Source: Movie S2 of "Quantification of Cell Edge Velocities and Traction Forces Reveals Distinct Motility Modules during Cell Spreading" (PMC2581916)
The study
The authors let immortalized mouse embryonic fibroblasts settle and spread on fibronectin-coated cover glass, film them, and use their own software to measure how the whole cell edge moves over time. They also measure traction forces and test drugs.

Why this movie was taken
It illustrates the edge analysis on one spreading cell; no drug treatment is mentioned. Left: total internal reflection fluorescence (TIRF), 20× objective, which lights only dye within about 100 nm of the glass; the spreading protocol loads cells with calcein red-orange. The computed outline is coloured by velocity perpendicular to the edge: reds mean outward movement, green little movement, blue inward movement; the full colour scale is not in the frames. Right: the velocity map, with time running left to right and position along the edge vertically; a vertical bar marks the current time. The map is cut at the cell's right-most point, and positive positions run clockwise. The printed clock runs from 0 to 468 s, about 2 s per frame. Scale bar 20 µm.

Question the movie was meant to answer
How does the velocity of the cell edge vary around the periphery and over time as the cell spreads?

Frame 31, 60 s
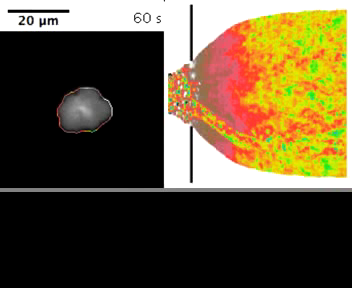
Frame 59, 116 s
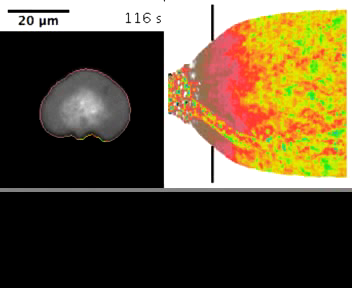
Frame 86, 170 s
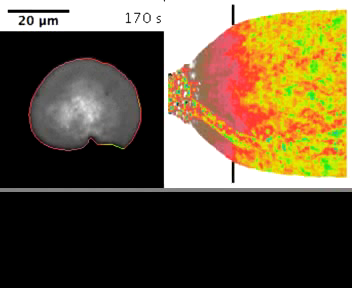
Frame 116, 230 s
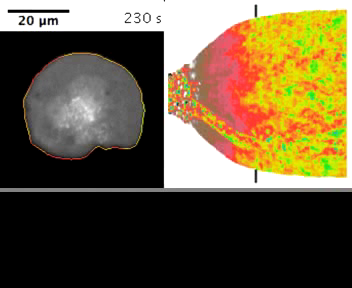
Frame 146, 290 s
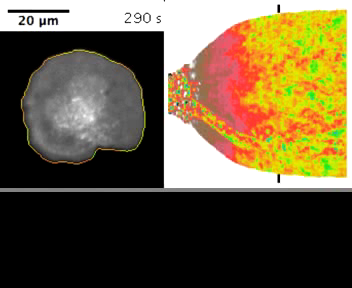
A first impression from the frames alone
The central close-contact zone has a bay facing the cleft, which fills as the stalled edge is released. The notes treat the cleft as an edge event and the central calcein as a separate matter. Between about 92 and 170 s the bright central zone also has a dark bay on the side facing the cleft, so inner and outer boundaries are both indented in the same sector. At about 186–212 s patchy calcein appears between the centre and the cleft. In the same interval the cleft tip, nearly still from 116 to 172 s, makes its main advance. Inference: edge protrusion here may depend on the cell underside behind it settling onto the glass, or on cytoplasm flowing in. Alternatively a single contractile or cortical structure spans the sector and relaxes. The coincidence occurs once, in one cell, so it does not show which came first.

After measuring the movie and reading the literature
Notch in cell centre near stalled edge
In one spreading cell the bright area under the cell body has a notch roughly facing a stalled stretch of the cell edge, but the notch is no darker than other places equally far from the edge, turns away from the stalled stretch and has no single filling time, so there is no good evidence that filling it frees the edge.

The tests that would settle cause (membrane height, flow, myosin, many cells) cannot be run on these files. What follows rests on one notch and one release in one cell, plus four clefts in a second.

As this fibroblast spreads, one edge sector stalls and forms a cleft. The reader saw that the bright calcein zone under the body is notched on that side, and suggested that filling the notch releases the edge.

The notch is real: the deepest minimum at all three thresholds from 92 to 170 s, 3.8 µm from the centre at 120 s against a ring median of 6.8 µm. The tip does stall, at 22-24 nm/s from 116 to 172 s, then moves at 93 nm/s (172-186 s) and 56 nm/s (186-212 s), so release starts earlier than described.

The link is weak. By 106-140 s the notch spots are 1.13-1.37 times lamella brightness and rank in the 79th-90th percentile of pixels equally far from the edge; the notch is a place that failed to brighten. The cleft stays at 71-78° while the notch turns from 84° to 108-114°. Filling has no single time: half-rises run from 126 to 198 s around the tip's 184 s. Some spots beside the cleft do precede the tip, but two of three began at or outside the edge. A similar notch later faces an unrestrained edge at 210-219°.

Shared shape followed by flattening fits better. Inner and outer outlines match at 120 s (r 0.86; 0.84 without the cleft sector) and no longer at 186 s. The same cell in bright field flattens at about 140-186 s, and calcein rises in all eight sectors of the 8-10 µm ring at 140-160 s. Against this, the notch is deeper than outline or ellipse predicts (overlap 0.88 and 0.87), so a local structure is still needed.

The second cell is mixed: 1 of 4 clefts pairs clearly with a reduced bright zone and recovers with it, 1 is borderline, and 2, including the deepest lasting one, do not at the same threshold. That pairing supports the reader's coincidence, not its direction.

I also tested whether the overhanging body stalls the edge. It overhangs the cleft by 1.1-1.8 µm, but equally or more overhung edges at 60 s advanced fast (87-128 nm/s), so no.

The paper reports the slow edge sector in about half of isotropic cells and plots it for this cell. It shows the notch in images without discussing it, as far as I read. I found no paper pairing the two.

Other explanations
1. Underside settles and permits protrusion. For: three strand spots half-rise at 142-168 s, before the tip at 184 s; one S3 cleft and bay recover together. Against: two of those strand spots start at 0.59 of lamella, at or outside the edge, so their rise is largely edge arrival; bay spots are already brighter than lamella by 106 s; the bay at 111° fills at 198 s, after the tip; 2 of 4 S3 clefts have no bay at threshold 1.4. About 10%.
2. Cytoplasm inflow drives the edge. Same timing evidence; volume and flow unmeasured. About 5%.
3. One contractile or cortical structure spans cleft and bay. For: co-indented 92-140 s. Against: the bay turns about 25° away while both persist. No myosin or actin marker. About 8%.
4. Dye-excluding or out-of-contact organelle is the main cause. For: bay moves independently; similar bay at 210-219° later. Against: sampled spots never below lamella level. About 12%.
5. Optics/display: fixed-side prism illumination, scattering by the body, 8-bit compression. Not excluded, about 5%. Against: stable over three thresholds, maxima unsaturated at 100-160 s (203-229).
6. Body overhang holds the edge back (my earlier lead). Came out against, see novel case.

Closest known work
PMC2581916 (source, opened) is nearest: same cell, same slow sector, said to occur in about half of isotropic cells; left over is only the inner notch and its timing. 
PMC6310885 (opened, passages): fibroblasts attach and flatten, spread radially, then slow; isotropic cells have smooth lamella over more than 2/3 of the circumference, anisotropic ones short lamellae separated by concave edges. No inner TIRF zone against clefts in the passages read. 
PMC3728925 (opened, passages): epithelial cells go from sphere to capped sphere; same global-flattening frame, no local notch. 
Searches 24-26 and 28-32 returned no paper pairing inner notch and edge cleft; the 2004 spreading paper cited by the source was not retrieved.

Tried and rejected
Body overhang as a brake on the edge: rejected. Overhang at the cleft is probably a result of the stall. Single bay-to-tip lag: half-rises span 126-198 s, none quoted. Distance-from-edge core as full model: overlap 0.64-0.68 at 92-140 s, worse than scaled outline or ellipse. Textured-region body outline in a check: contaminated by fringes, replaced by the compact dark body of a check, which itself cannot be followed after about 140 s. Earlier statement '0 of 1 cells repeat' was too strong: one S3 cleft does pair. A check failed on a missing file; a check crashed after its contour table and was completed in a check.

